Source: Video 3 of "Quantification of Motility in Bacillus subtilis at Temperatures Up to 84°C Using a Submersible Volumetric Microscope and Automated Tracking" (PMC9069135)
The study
The authors put a digital holographic microscope in a heated water bath, film live Bacillus subtilis (type strain ATCC 6051) in liquid motility medium in a chamber 1 mm deep, and measure how the cells move at different temperatures.

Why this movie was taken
It is one of a series recorded at different temperatures, here 34 °C. It shows live cells without any fluorescent label. Each frame is a portion of a single focal plane, reconstructed by computer from a hologram as an amplitude (grey-level) image after background subtraction; cells above or below this plane are out of focus. The plane's height in the chamber is not stated. Single panel, 250 frames at 15 frames/s, about 17 s in all. Scale bar 20 µm. No clock is printed.

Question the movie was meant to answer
At 34 °C, which cells in this plane swim actively and which do not, and what do their paths and speeds look like?

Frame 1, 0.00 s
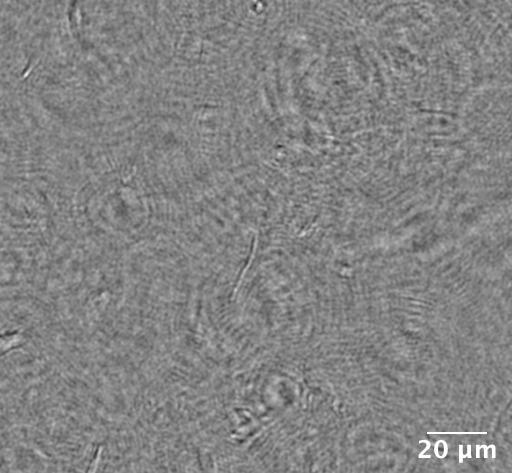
Bacillus subtilis is a rod-shaped bacterium that swims with many flagella spread over its body. In other work, each flagellar motor is driven mainly by protons flowing into the cell. When the motors turn counterclockwise, the helical filaments bundle behind the cell and push it along a run; when some reverse, the bundle loosens and the cell tumbles to a new heading. Growing cultures are also known to mix separated swimmers with chains of unseparated sister cells, which often lack flagella. At 34 °C, within the normal growth range, motors should be well powered, so this movie tests which cells actually swim, along what paths and how fast.

For now the population is sparse and well spread, with only a few cells near the focal plane. A short rod lies toward the upper left, while a slender, slightly curved one near the centre spans about 23 µm, far longer than a single cell, so it is probably a chain or an undivided filament. The surrounding rings and fringes are diffraction from cells at other depths, so more bacteria occupy the fluid than are sharply seen. Flagella are not resolved, and one frame cannot separate swimmers from drifters; background subtraction may also have weakened any truly stationary cells.

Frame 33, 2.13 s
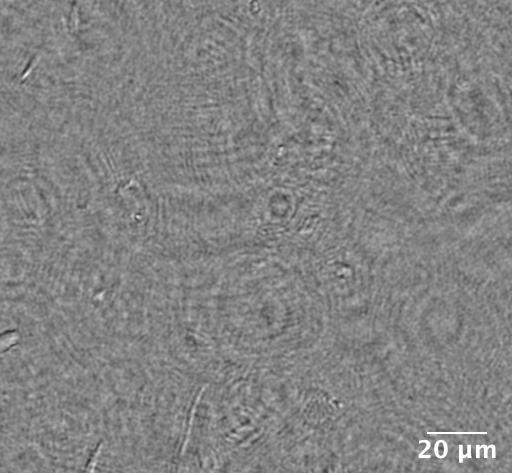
The long cell or chain is swimming, so although chains often lack flagella, this one must carry working ones. It travels about 54 µm toward the lower edge in 2.13 s, roughly 26 µm/s at a nearly constant pace. Its path follows its own long axis with no stop, reversal or sharp turn, as expected of a run. Probably many motors along the body turn counterclockwise together and their bundled filaments push it lengthwise; drift would not favour its axis.

The short rod at upper left and the slender one at the lower edge keep their positions, so they are not swimming. Whether they lack rotating flagella or are stuck to a surface cannot be told here.

Left of centre, a cell's broad diffraction ring shrinks to a compact spot, and a second ring near the centre is tightening. Both cells are therefore changing depth, probably approaching this plane, by swimming or by sinking.

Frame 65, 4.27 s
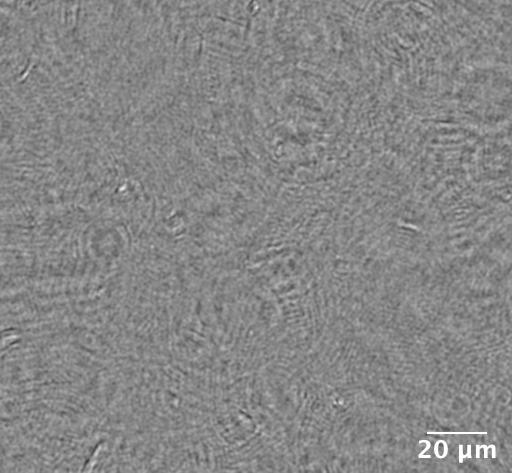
Cells are swimming through the fluid in all three dimensions. The one left of centre, compact at 2.13 s, spreads into ever wider rings, so it has crossed this plane and kept going. Its sideways travel is only about 7 µm/s, probably because most of its path runs along depth. The second cell, near the centre, sharpens into a rod about 7 µm long, swimming rightward along its own axis. Its in-plane speed rises from about 13 to 28 µm/s, which may reflect a steep path levelling into the plane rather than stronger motors. A third ring tightens while moving the other way at roughly 19 µm/s. Such opposed headings beside unmoving neighbours argue for flagellar propulsion and against flow, and sinking, normally far slower, now looks unlikely for the earlier rings.

The long chain leaves past the lower edge, still at about 25 µm/s. The rods at upper left and the lower edge remain in place, so non-swimmers coexist with well-powered swimmers.

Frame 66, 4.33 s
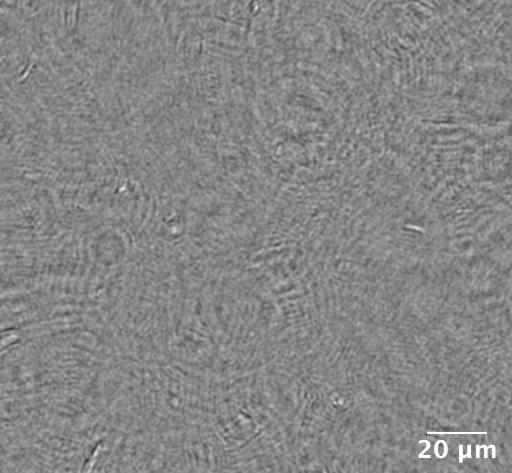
The rod-shaped swimmer right of centre is still in its run. In this single 0.07 s step it advances about 1.8 µm, roughly a quarter of its length, keeping its rightward, slightly downward heading along its own axis. That is about 27 µm/s, matching its last speed within measuring error. Thermal jostling would probably shift a rod this size only a few tenths of a micrometre in that time. At this scale, viscous drag stops a cell almost instantly once thrust ends, so its motors must be turning throughout, probably with the flagellar bundle intact. It also stays sharp, which fits a path now lying nearly within this plane.

Left of centre, the cell seen earlier as the third tightening ring gathers into a brighter spot. It is still on its down-left course, so this oblique swimmer is now reaching focus, though whether it comes from above or below cannot be told.

The rods at upper left and the lower edge do not move, as expected of non-swimmers, but this interval is too short to add much.

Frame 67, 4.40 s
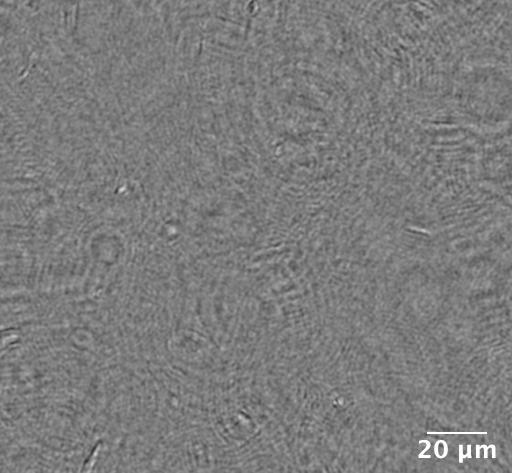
The rod-shaped swimmer right of centre continues its run without a tumble. It advances about 2 µm farther along its own axis in 0.07 s, or roughly 30 µm/s. That is not a clear acceleration over the last step, because an error of only a third of a micrometre shifts the estimate by about 5 µm/s. The unchanged heading fits a flagellar bundle that is still intact, and its continued sharpness fits a path close to this plane.

Left of centre, the oblique swimmer is now a compact bright spot and barely shifts in this step, by under 1 µm. It averaged about 18 µm/s over the preceding second or so, so one short step does not show that its motors stopped. It is more likely tilting, or moving mostly along depth, as it crosses focus. Two ringed cells below it become clearer and seem to move about 1 µm leftward, against the rod's heading. They are probably out-of-focus swimmers, though their blurred centres make this tentative.

The rods at upper left and the lower edge stay in place.

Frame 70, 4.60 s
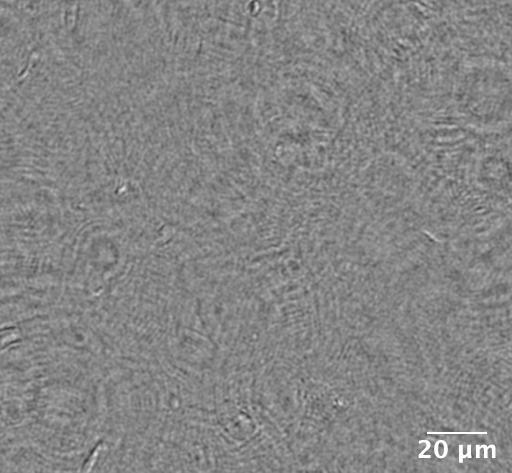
The rod-shaped swimmer right of centre is still under power, but its run is no longer perfectly straight. It covers about 4.3 µm in 0.20 s, roughly 22 µm/s in the plane, and its last step is the shortest. Its body tilts back and forth and ends at a steeper angle. That may reflect wobble, since a spinning bundle makes the body counter-rotate, but a change of course is also possible. It also fades and looks shorter, so the apparent slowing may be a tilt along depth rather than weaker motors.

The oblique swimmer left of centre moves on after its slow step, shifting about 2.5 to 3 µm down-left, near 14 µm/s, while its spot briefly breaks up. Its slow step was therefore short, and it is probably rolling or tilting as it passes through the plane. Below it, one ring widens and another tightens to a small core, so these cells are probably leaving and nearing focus. Their sideways shifts are under about 1 µm, so the faster leftward motion I suspected was not sustained.

The rods at upper left and the lower edge stay put.

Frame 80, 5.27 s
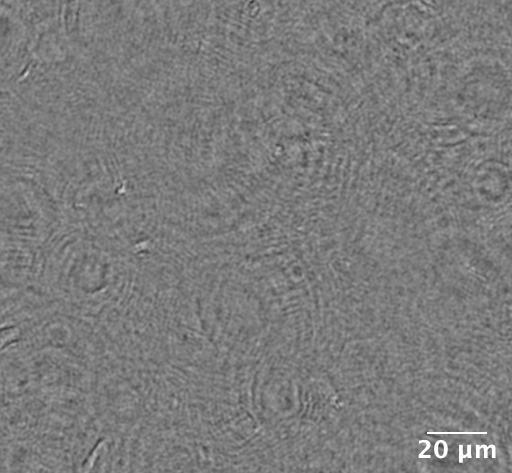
The rod-shaped swimmer right of centre keeps running down and to the right while leaving focus, and its run has bent. Its path dropped from about 20° below rightward before 4.5 s to about 40° now and did not return, so the tilt seen at 4.60 s was a modest change of course and not wobble alone. It covers about 19 µm in 0.67 s, averaging 28 µm/s, so its motors probably kept near-steady thrust. A full tumble, with loss of thrust and a large random turn, therefore looks unlikely; a gently curved run or a brief disturbance of the bundle fits better. Its fading suggests a slight tilt along depth.

Between centre and left edge, the oblique swimmer sharpens again and travels about 10 µm, near 14 µm/s, its heading flattening from down-left to nearly leftward. A wide-ringed neighbour moves roughly the same way at about 11 µm/s, still out of focus. The rod's different heading and the fixed cells argue against shared flow.

A separate compact bright cell above them stays within about 0.5 µm and near focus. It is probably non-swimming, perhaps jiggling or turning in place. The rods at upper left and the lower edge remain in place.

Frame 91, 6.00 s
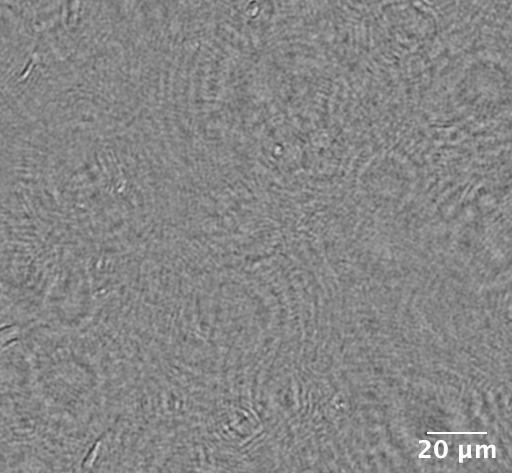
The oblique swimmer between the centre and left edge runs on and starts to turn. It covers about 14 µm in 0.73 s, near 20 µm/s, first heading left and only slightly downward as a compact body. In the last 0.2 s its path bends more steeply downward while it dims and splits into a double spot. The rise from 14 µm/s probably means its path levelled as it crossed focus, not that its motors sped up; the bend may be the start of a reorientation or a swing out of the plane.

The rod-shaped swimmer holds its new, steeper heading at roughly 26 µm/s, blurs further and leaves past the right edge, so its run ends unseen. The wide-ringed neighbour still drifts down-left, but the bright spot at its rim stays behind, so that spot is probably a separate, non-swimming cell. Near the right edge another ring tightens and then breaks into stripes while shifting only slowly, perhaps a cell moving mainly along depth.

A compact cell above centre becomes clearer without travelling, probably because overlapping fringes from other cells fade. Like the rods at upper left and the lower edge, it is not swimming; lost flagella, idle motors or attachment remain possible.

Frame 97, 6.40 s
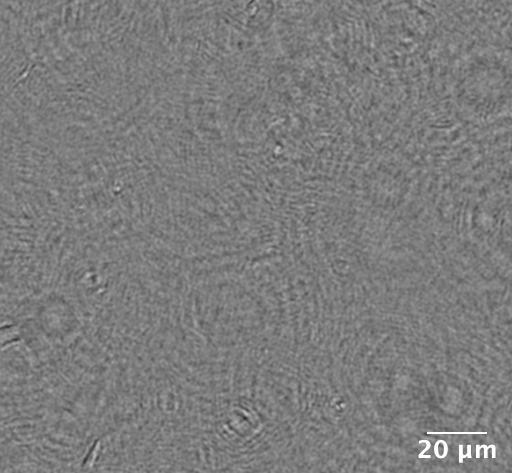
The oblique swimmer left of centre has turned and keeps swimming. It is now a double spot, first faint and then brighter, just above the fixed spot identified earlier, and moves about 6 to 7 µm in 0.40 s, near 16 µm/s. Its course has swung from about 20° below leftward to about 55° within roughly 0.3 s, with little loss of speed. That fits a mild reorientation, perhaps a brief loosening of the bundle, or a bend of the path in depth; a full stop is not seen. The wide-ringed neighbour moves in a similar direction while its ring tightens, so it seems to be approaching focus. Local flow could explain their similar headings, but the fixed spot beside them does not move.

At lower right, two diffuse patterns emerge, probably deeper or shallower cells, but they flicker too much to give a speed.

The compact cells above centre and near the lower edge, and the slender rod below, hold position. The upper-left rod also does not travel, but it fades and seems to lie at a shallower angle. It may be tilting or pivoting without swimming, although passing fringes or the background subtraction could mimic this.

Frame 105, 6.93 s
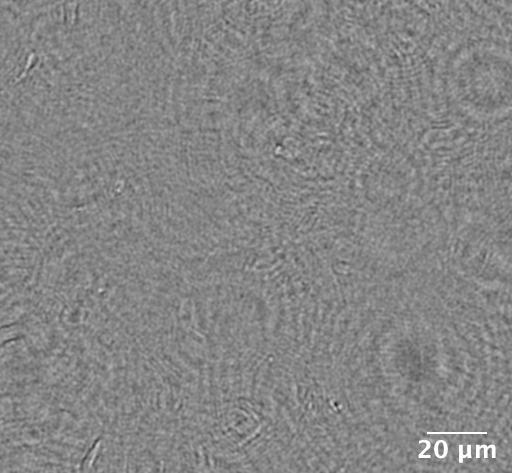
Swimmers keep passing through this plane while the fixed cells stay put. The double-spotted swimmer left of centre slides past the fixed spot, which is left alone and sharp, and continues down-left about 13 µm as a diffuse pattern. That is near 25 µm/s on its new, steeper course, so its motors are still driving as it leaves focus. Its wide-ringed neighbour loses its clear ring, so I cannot confirm that it reached focus.

Near the right edge, a ringed cell travels downward about 11 µm in 0.53 s, near 20 µm/s, before breaking into stripes. It is probably a swimmer just off this plane. At lower right a broad, dark ring pattern grows clearer and moves upward and slightly left, by roughly 8 to 10 µm. Despite its blurred centre that is within swimming speed, so it is probably a swimmer far from this plane.

The upper-left rod brightens and steepens again without travelling, which could be pivoting in place by thermal rotation or loose attachment. The compact cell near the lower edge gains a darker core but stays within about 1 µm. A cell that hardly moves is partly removed by the background subtraction, so small shifts can change its brightness without any change of tilt or depth.

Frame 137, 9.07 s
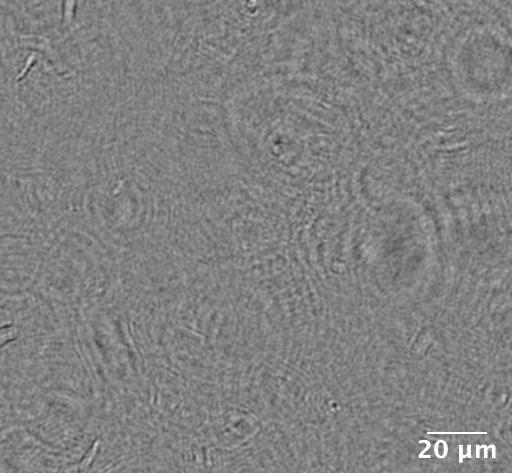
Three cells are swimming on separate, gently curved or nearly straight paths, all somewhat out of focus. The swimmer near the right edge keeps its striped pattern and runs about 33 µm down-left in 2.13 s, a steady 15 to 16 µm/s. At lower left, another striped cell enters from the bottom edge and swims upward and slightly left at about 23 µm/s. Both patterns stay recognisable, so these runs probably lie nearly parallel to the plane, with bundles intact and no clear tumble.

The diffuse dark ring from lower right keeps travelling: it moves upward about 37 µm, near 17 µm/s, and is probably a swimmer far from this plane. Opposed headings beside fixed cells again favour self-propulsion over flow.

The upper-left rod sharpens without travelling, and the lower-edge rod holds position. The compact cell above centre switches from bright to dark at one of its ends while staying within about 1 µm. This need not be a tilt or depth change: when a cell that barely moves is subtracted as background, a slow creep leaves a bright image beside a dark one. Either way, it is not swimming.

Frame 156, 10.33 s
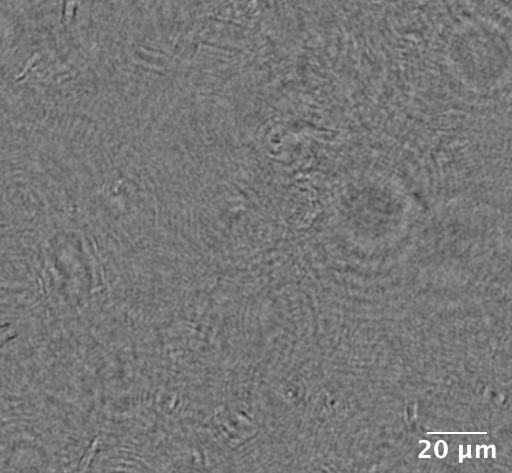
Four cells are swimming on separate headings, and one of them comes to a halt in the plane. The striped cell at lower left continues upward and slightly left, covering about 29 µm in 1.27 s; its 23 µm/s matches its earlier pace. The swimmer that came in from the right edge is now a short cell at lower right, curving from down-left to almost straight down at a steady 19 µm/s. A third emerges beside the upper-left rod and heads rightward along its stripes at about 32 µm/s, the fastest steady pace so far. The rod itself only fades in place, so flow cannot explain that passage.

The broad dark ring right of centre first continues its upward run, about 16 µm at near 18 µm/s, until close to 10 s. Its centre then stays nearly still for about 0.4 s. It may have paused to reorient or turned along depth; its blur and overlapping fringes prevent me calling this a tumble.

Near the lower edge, a diffuse ring condenses into a compact spot while shifting only about 3 µm sideways. This cell is probably approaching the plane mainly along depth.

The compact cells above centre and near the lower edge, and the lower-edge rod, remain non-swimming.

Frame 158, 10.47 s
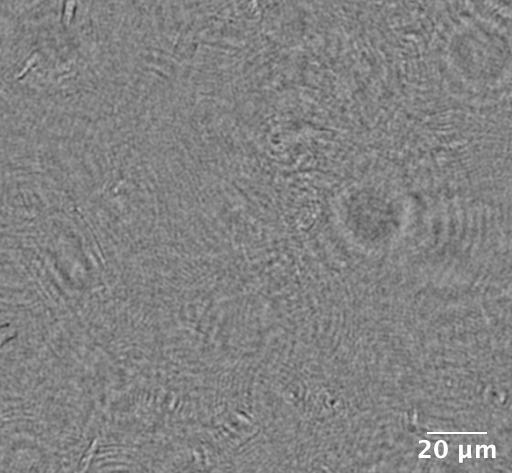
Three cells keep swimming on their earlier headings, so their motors are still turning and their bundles probably remain intact. The short cell at lower right runs about 2.3 µm farther down in 0.13 s, near 17 µm/s. The one that passed the upper-left rod advances about 3 to 4 µm rightward and slightly down. Both are close enough to their previous pace, given the short interval, that no change in thrust can be claimed. The striped cell at lower left rearranges into longer stripes still aligned with its path. It may be rolling or tilting, and its pattern keeps advancing, though its centre is too diffuse for a speed over so short a step.

The broad dark ring right of centre grows clearer and its centre shifts a few micrometres downward, opposite to its earlier run. This is a hint of turning back, but stripes now lie beside it, toward another faint, far-out-of-focus dark patch on its right. Overlap of the two patterns could pull the apparent centre, so the shift is tentative.

Near the lower edge, the newly compact spot weakens within about 1 µm, so continued approach is no longer supported; it may have passed best focus. The upper-left and lower-edge rods remain in place.

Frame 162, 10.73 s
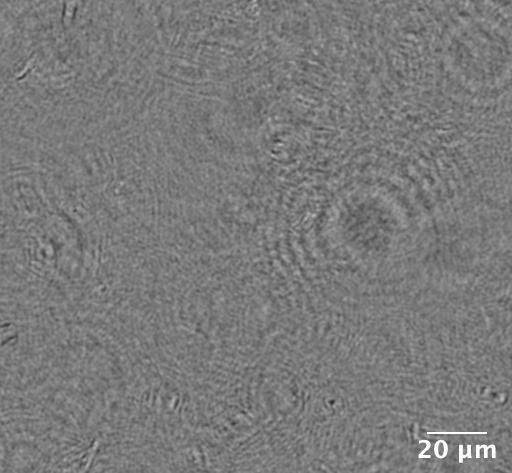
Reorientation, not only straight swimming, now seems to be under way. Right of centre, the far-out-of-focus cell that had run upward until about 10 s now lies about 7 to 8 µm below its position at 10.33 s. It has therefore probably turned back, as after a tumble or a reversal, though a neighbour taking over the pattern remains possible. The stripes beside it fade and reappear on changing sides. They lie partly toward the second dark patch on its right, so overlapping diffraction from two cells is a simpler cause than one body turning.

The striped cell at lower left keeps swimming upward and slightly left, by roughly 6 to 7 µm. Its long stripes give way to a compact core with curved fringes, so it may also be rolling or tilting; the shifting blur makes an exact speed unsafe.

The short cell at lower right still runs down, about 4 µm at near 15 µm/s. The rightward swimmer that passed the upper-left rod advances about 8 µm, near 31 µm/s, and broadens, probably because its depth is changing. The upper-left and lower-edge rods stay put, so shared flow explains none of this.

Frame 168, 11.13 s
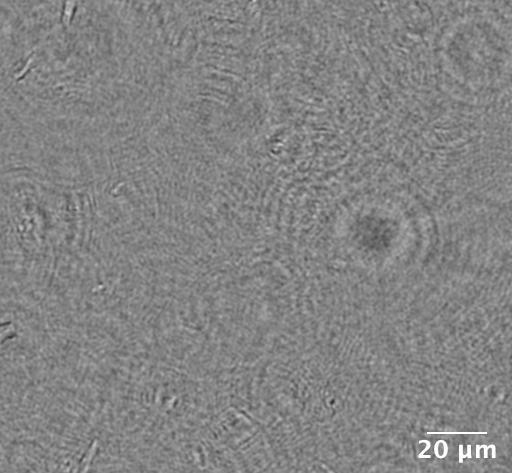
The far-out-of-focus cell right of centre has moved back down and is slowing to a stop in the plane. Its centre shifts about 4 µm, ending roughly 10 µm below the top of its earlier upward run, and its core becomes darker and more compact, so it is probably also changing depth. This supports a turn-back over a steady run, but not a particular mechanism. Its side fringes fade and return several times within 0.4 s on changing sides of the ring. I would not read that as the cell spinning, since a second dark patch beside it can make such fringes by overlap and the frame rate is too slow to follow a spin.

The swimmer at lower left continues up and left, roughly 10 µm at about 25 µm/s. Its stripes swing from slanted to nearly upright before a compact core returns, so its body is probably rolling or tilting while its motors maintain thrust. The rightward swimmer advances another 12 µm or so at about 31 µm/s, still along its own stripes, with no sign of a tumble.

A compact cell between the centre and left edge brightens, then dims in place. The lower-right swimmer fades near the scale bar, and the fixed rods stay put.

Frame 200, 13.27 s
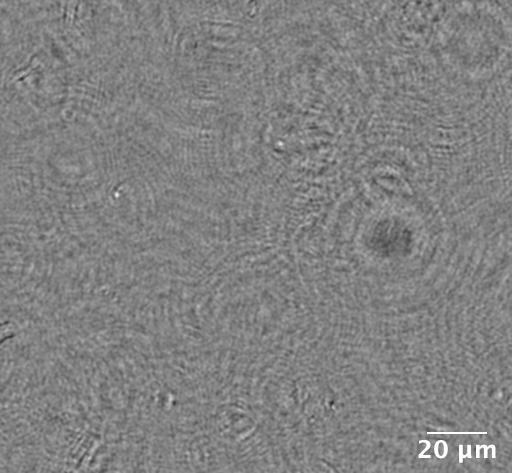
Two long runs continue above or below this plane, while the cells left near focus are mostly non-swimmers. At left, the striped swimmer that entered at the bottom edge goes on upward about 45 µm in 2.13 s, near 21 µm/s. Its path can be followed without a break for about 6 s, so its motors have driven an intact bundle all that time, with only a gentle bend. Behind it, a small ring appears and widens with little sideways travel, possibly a cell moving along depth.

The rightward swimmer from beside the upper-left rod crosses the field at a steady 31 to 32 µm/s, bending slightly downward. By the end it is the striped pattern passing just above the far-out-of-focus cell right of centre, so that pattern is a second cell in transit. Its fringes probably cause some of the changes around the other cell's rim. That far-out-of-focus cell now shifts only about 4 to 5 µm in all, far below swimming speed in the plane, after its turn back.

The fixed cells change appearance without travelling. The compact cell left of centre sharpens to a bright spot, and the lower-edge rod breaks into parallel stripes. Small tilts or depth shifts could do this, but so could a slow creep against the subtracted background.

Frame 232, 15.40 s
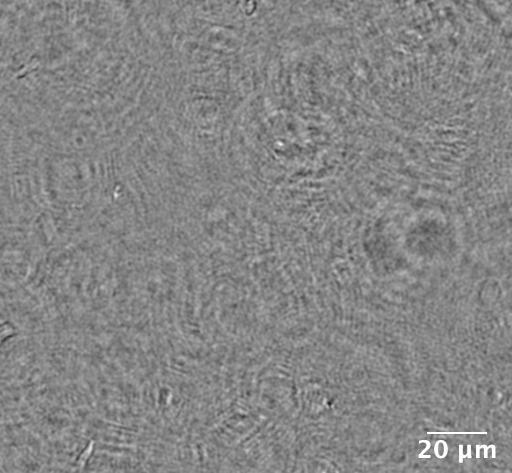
The long rightward run ends at the edge of the field. The striped pattern past the dark cell's rim is the swimmer that started beside the upper-left rod: it goes on down-right at about 31 to 33 µm/s and leaves near 15 s. Over more than 5 s it covered roughly 160 µm on a gently curving path without a stop or sharp turn, the longest run in this plane's view. Its bundle probably stayed intact throughout.

At least two cells lie in the far-out-of-focus pattern right of centre. A dark spot forms off-centre near 14.3 s, then shifts about 8 µm rightward over the next second, until two cores sit about 15 µm apart. This is probably a second cell crossing behind or in front of the first while changing depth, not division, which takes far longer. Its average of about 8 µm/s is slow for a swimmer in the plane and may hide motion along depth.

At left, the small ringed cell keeps widening with little sideways travel and fades, as expected of motion along depth.

The lower-edge rod resolves from stripes into one slender body about 10 µm long without travelling, so it is probably a non-swimming chain or long cell. The upper-left rod and compact cells also stay put.

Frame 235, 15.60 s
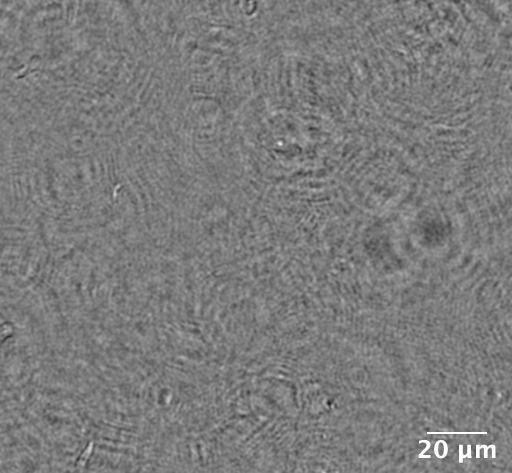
The second cell in the far-out-of-focus pair right of centre keeps separating from its neighbour, which supports two overlapping cells over one turning cell. Its diffuse core tightens while shifting about 3 µm right and slightly upward in 0.20 s, and the other core hardly moves, so their spacing grows. Taken alone that step is about 15 µm/s, but the blurred centre could be wrong by a micrometre or more, and the cell averaged only about 8 µm/s over the previous second. Slow swimming, or swimming mostly along depth, fits better than a new burst of thrust. The tightening suggests that its depth is changing too.

Just above the pair, concentric arcs become clearer without clear travel. A faint ring stood at the same place between about 6 and 9 s, so they probably come from a cell far from this plane that stays put sideways.

Left of centre, the fixed compact cell lengthens from a double spot into a slender, curved body about 6 µm long. It is probably a rod tilting to lie more nearly in this plane, through thermal motion or around an attachment, not swimming. The upper-left and lower-edge rods stay put.

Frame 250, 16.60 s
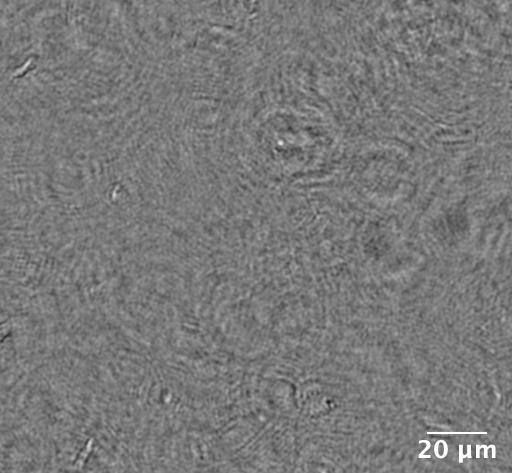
Right of centre, the moving member of the out-of-focus pair drifts on slowly. It shifts only about 1.5 µm over the first half second, then about 5 µm right and slightly upward by 16.60 s, or about 7 µm/s over the whole interval. Its core dims and spreads toward the end, so it is probably changing depth again. The slow pace may be motion mainly along depth or weak thrust. The heading hardly changes, so I cannot call a tumble. The other core stays almost in place, widening the gap to roughly 25 µm, which again favours two independent cells.

The arcs just above the pair resolve into an oval ring centred on one place. It matches the faint ring seen there earlier, making a third cell below or above this plane likelier than simple overlap.

The upper-left rod sharpens into a continuous body without travelling, while the compact cell left of centre foreshortens again. Tilting could explain both, as could slow creep against the subtracted background. The lower-edge rod stays in place, so all three remain non-swimming.

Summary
*B. subtilis* swims when ion flow turns its flagellar motors and the bundled filaments push the rod along; here propulsion is inferred from paths, because flagella are not resolved. The population is mixed throughout. From 0.00 to about 3.4 s, a cell or chain about 23 µm long runs along its own axis at about 25–26 µm/s and leaves. From about 3 to 6.1 s, a rod about 7 µm long runs right at 26–28 µm/s, its course bending by some 30° downward. One cell crosses the plane obliquely from about 3 to 7 s at an average near 18 µm/s and turns by about 40° near 5.9 s. Three out-of-focus swimmers then make long runs: one from the right edge curving downward (about 6–11.8 s, 16 µm/s), one from the bottom edge upward (about 7–13.5 s, 23 µm/s) and one from beside the upper-left rod across the field (about 9.7–15 s, 31 µm/s). A cell far from the plane runs upward to about 10 s, seems to turn back by 11 s and then nearly stops; by 14–16.6 s its pattern holds at least two cells. Several rods and compact cells never swim.

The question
The movie answers it partly. Active swimmers include the long cell or chain (0.00–3.4 s), the rod right of centre (4.27–6.00 s), the oblique swimmer (2.9–7 s) and the three long out-of-focus runs (6–15 s). Their speeds in the plane span about 16 to 31 µm/s, around and above the 18.6 µm/s reported for *B. subtilis* in liquid elsewhere (PMC7298715). Paths are straight or gently curved; one mild turn and one probable turn-back are the only marked reorientations. The upper-left and lower-edge rods and the compact cells left of centre, above centre and near the lower edge do not swim, as 0.00, 6.93, 11.13 and 16.60 s show. In the study's film of killed cells at 28 °C, cells drift at only about 1–3 µm/s, which supports calling the fast cells swimmers, although the temperature differs. Depth motion is unmeasured, so speeds are minimum values. The swimming fraction cannot be counted, not least because a perfectly still cell would be subtracted away.

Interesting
1. A very long cell or chain swims as fast as a shorter rod (0.00–6.00 s). Flagella along its length may add thrust as drag grows. I am confident of the motion, but not whether it is a chain. Membrane and flagellar stains would show septa and flagella; speed could then be plotted against length.

2. The non-swimmers shift about 2–4 µm over 16.6 s, mostly leftward or upward, and many flip between bright and dark or split into stripes. Averaged over the movie they almost vanish, so the background removed is close to the movie's own average. A creeping cell then leaves a dark image of its mean position, and several apparent tilts or depth shifts may be this effect. They may lie at or near a wall, with slow flow or stage drift. I am fairly sure of the subtraction effect, not of the cause of the creep. Fixed beads and unsubtracted holograms would separate these.

3. Six swimmers followed for about 30 s in all, some for 5–6 s each, show only one marked turn and no full tumble. In other work *B. subtilis* in liquid had a median tumble bias of 0.24 (PMC7298715), which would lead one to expect more turns. Straight swimmers are easier to follow, and small or depth-directed turns are hidden, so confidence is low. Three-dimensional tracking beside a smooth-swimming chemotaxis mutant would test it.

